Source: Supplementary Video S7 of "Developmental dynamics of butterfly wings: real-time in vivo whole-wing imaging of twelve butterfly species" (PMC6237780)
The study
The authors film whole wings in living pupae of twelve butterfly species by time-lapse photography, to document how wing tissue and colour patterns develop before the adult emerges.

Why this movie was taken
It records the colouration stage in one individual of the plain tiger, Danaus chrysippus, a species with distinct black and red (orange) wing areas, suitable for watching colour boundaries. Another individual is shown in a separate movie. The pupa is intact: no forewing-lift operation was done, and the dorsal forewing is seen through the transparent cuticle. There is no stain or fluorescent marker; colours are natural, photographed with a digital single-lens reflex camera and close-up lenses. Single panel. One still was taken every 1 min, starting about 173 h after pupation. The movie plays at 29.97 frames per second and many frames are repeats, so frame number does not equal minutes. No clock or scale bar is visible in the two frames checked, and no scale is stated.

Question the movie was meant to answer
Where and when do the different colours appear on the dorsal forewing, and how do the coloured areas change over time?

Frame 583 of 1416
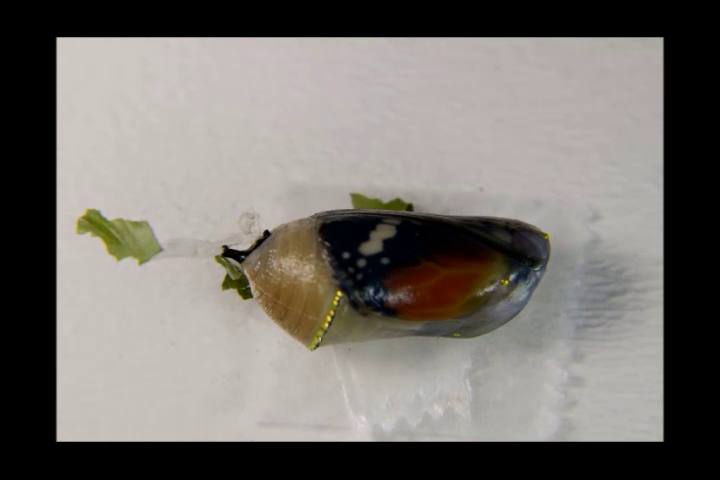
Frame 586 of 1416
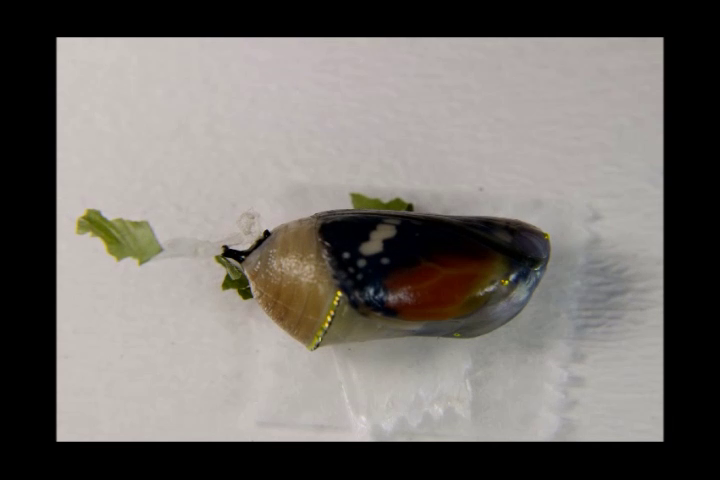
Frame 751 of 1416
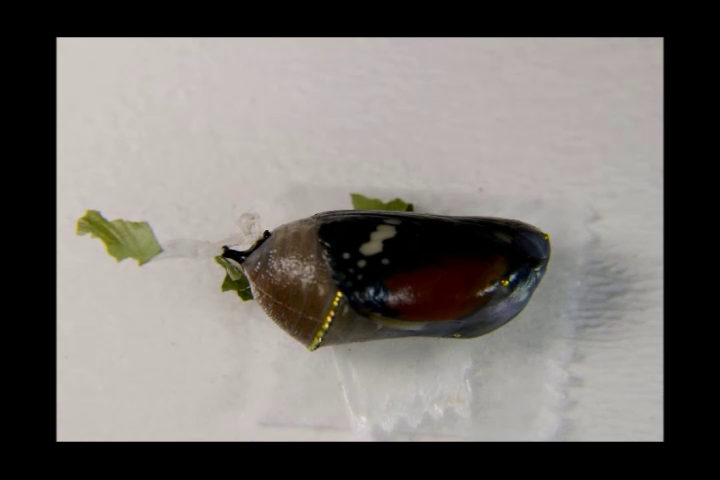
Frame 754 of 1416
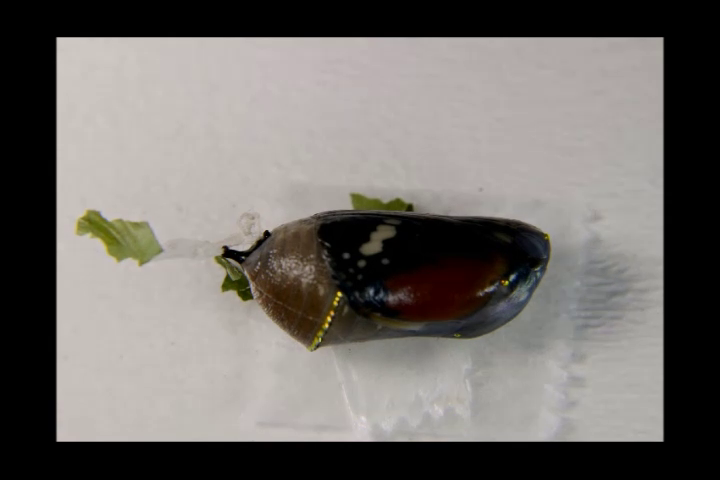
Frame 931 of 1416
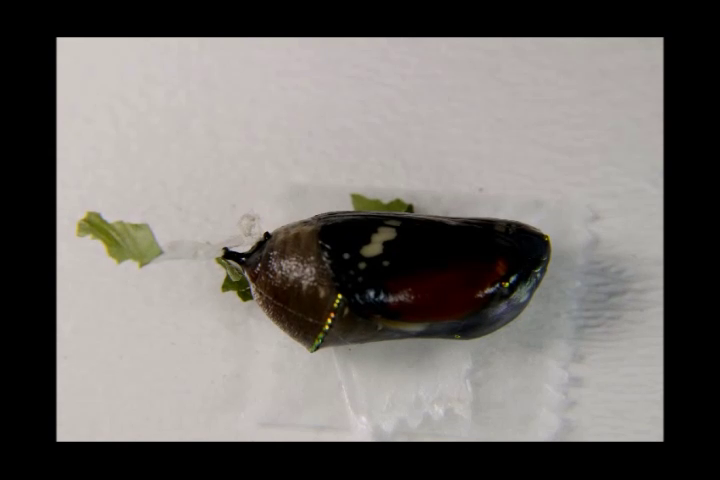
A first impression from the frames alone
Marginal white spots fade while the subapical band stays visible, then many reappear at the dry-out, which hints at two kinds of white element. Seen: the band stays conspicuous from 485 on and only dims to beige. The small spots become smaller and dimmer through 606-1010, and much of the marginal row can hardly be made out. Marginal spots start to show at about 1050, and by 1091 a dense set of bright white spots is present. Established: unpigmented chitin scatters light strongly in air and weakly in fluid. Inference: band scales may have extra opacity that survives wetting (both wing surfaces pale, denser scales, or a pigment or filling), whereas marginal spots may be white only when air-filled, or white on one surface only. Glare at the margin and dark tissue beneath are simpler alternatives.

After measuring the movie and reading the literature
Small white wing spots vanish until drying
In plain tiger pupae the small white spots at the wing edge almost disappear before emergence while the large white band stays visible, then all brighten in about the last hour; the loss is graded and partly follows spot size, so it does not by itself show two kinds of white scale.

The test that would decide between scale types, wetting adult wings and examining scales, cannot be run on these movies, so what follows is a measured pattern with an inferred cause.

Before a plain tiger emerges, its finished forewing shows through the clear case. The first reader saw the small white spots fade while the subapical band persists, then return. The pixels confirm it. In frames 889-1012 the band holds 36% of its final contrast, larger inner spots 13-16%, smaller inner spots 5-6%, and two of two clean marginal spots 1-2%, under steady exposure. One grey dot near the tip is probably a mark on the case: it is visible on the pale pupa and does not slide with the wing. It also loses 37% of its contrast during the fading, so only the smaller inner and marginal spots fade clearly beyond a common loss.

Two kinds of white element are not required. Loss is graded. Within the band, edges lose more than the core in 3 of 3 Danaus movies, and retained contrast rises with spot area in 2 of 3 (S6 rho 0.75, S8 rho 0.66, n=10 each; S7 not significant, n=6). Small patches surrounded by black should lose light sideways if the wet scales scatter weakly; this is inference. Several results go against size as the whole account. In S7 marginal spots keep about a quarter of what similar inner spots keep, one of two outer spots in S6 is also low for its size, and the smallest S8 spot retains well. Some S8 areas are inflated by merging, and S8 bars gave no clean support. Early blur suggests a deeper or cloudier margin, but haze contaminates it. The band is also the largest element, so a distinct band scale type is not excluded (about 20%).

In S7 the marginal spots start to return at frames 1042-1045, band and inner spots at 1054-1060, abdomen at 1081. Outermost lower-margin spots also lead in S6 (2 of 2) and S8 (5 of 5), at coarse sampling, but spots near the apex do not (0 of 2). So the order is regional, not a proven front from the whole margin, and fluid or air was not seen.

Fig. 6 of the source paper shows the dim and bright states without comment in the passages read. That unpigmented scales lose whiteness when immersed is known from a moth (PMC5899422). What remains new is the graded loss and regional return in living Danaus pupae, a modest addition to familiar optics.

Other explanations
1. Two intrinsic kinds of white element (filling, pigment or stacking in the band), about 20%. For: S7 position effect at matched size, S6 mm327 low for its size, band core highest in 3 of 3. Against: graded series; in-band gradient; S8 marginal and inner small spots overlap; S6 apex spot retains well. Size and identity are confounded for the band, so not excluded.
2. Deeper or turbid cover over the margin as sole cause, about 10%. For: at frames 565-571 M1/M2 spread over 5.9 and 3.5 times their dry area, D/E 0.8-0.9; S6 mm318/mm327 1.8 and 2.4, S8 M457 3.8. Against: haze merges into these areas; it cannot explain dim small non-marginal spots.
3. White on one surface only, or darker tissue beneath, about 10%. Not testable: no underside view at this stage.
4. Glare covering spots, about 3%. True for M3; M1/M2 lie on near-black and still vanish.
5. Exposure, codec or splicing, about 2%. Background steady; clipping exaggerates low ratios.

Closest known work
Nearest opened: PMC5899422 (keyword passages). In the moth Paysandisia archon white-area scales are unpigmented, virtually transparent in oil, and white comes from stacked scales. Same: immersion removes whiteness. Differs: adult isolated scales; the passages read have no pupa, patch-size dependence or drying sequence. Left as new: the graded loss and the margin-first return inside living Danaus pupae.
PMC6237780 (opened): same movies, shown but not discussed in the passages read.
PMC3931798 (opened by keyword): Junonia orithya live pupal wings; no white-spot loss in the passages read.
PMC8320941 and PMC10284392 (search openings only): Zizeeria imaging; monarch white spot size.
Searches gave no direct match in titles and abstract openings.

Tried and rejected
Band values in a check used a ring inside the band (ratios 1.97 and 0.56 invalid); replaced by a check. S7 size correlation not significant. S8 white bars gave 0.30, 0.42, 0.42, 0.42 with unreliable widths: no clean support for size. Early blur areas near the case edge merge with haze (S8 apex 103 against 9 px). An earlier claim that all spots are equally white when dry was dropped: dry contrast differs (S6 0.11-0.43, S8 0.25-0.67). An earlier statement of a 10-15 frame lead in all three movies was dropped: it holds only for S7. S5 too dark; S11 not measured.

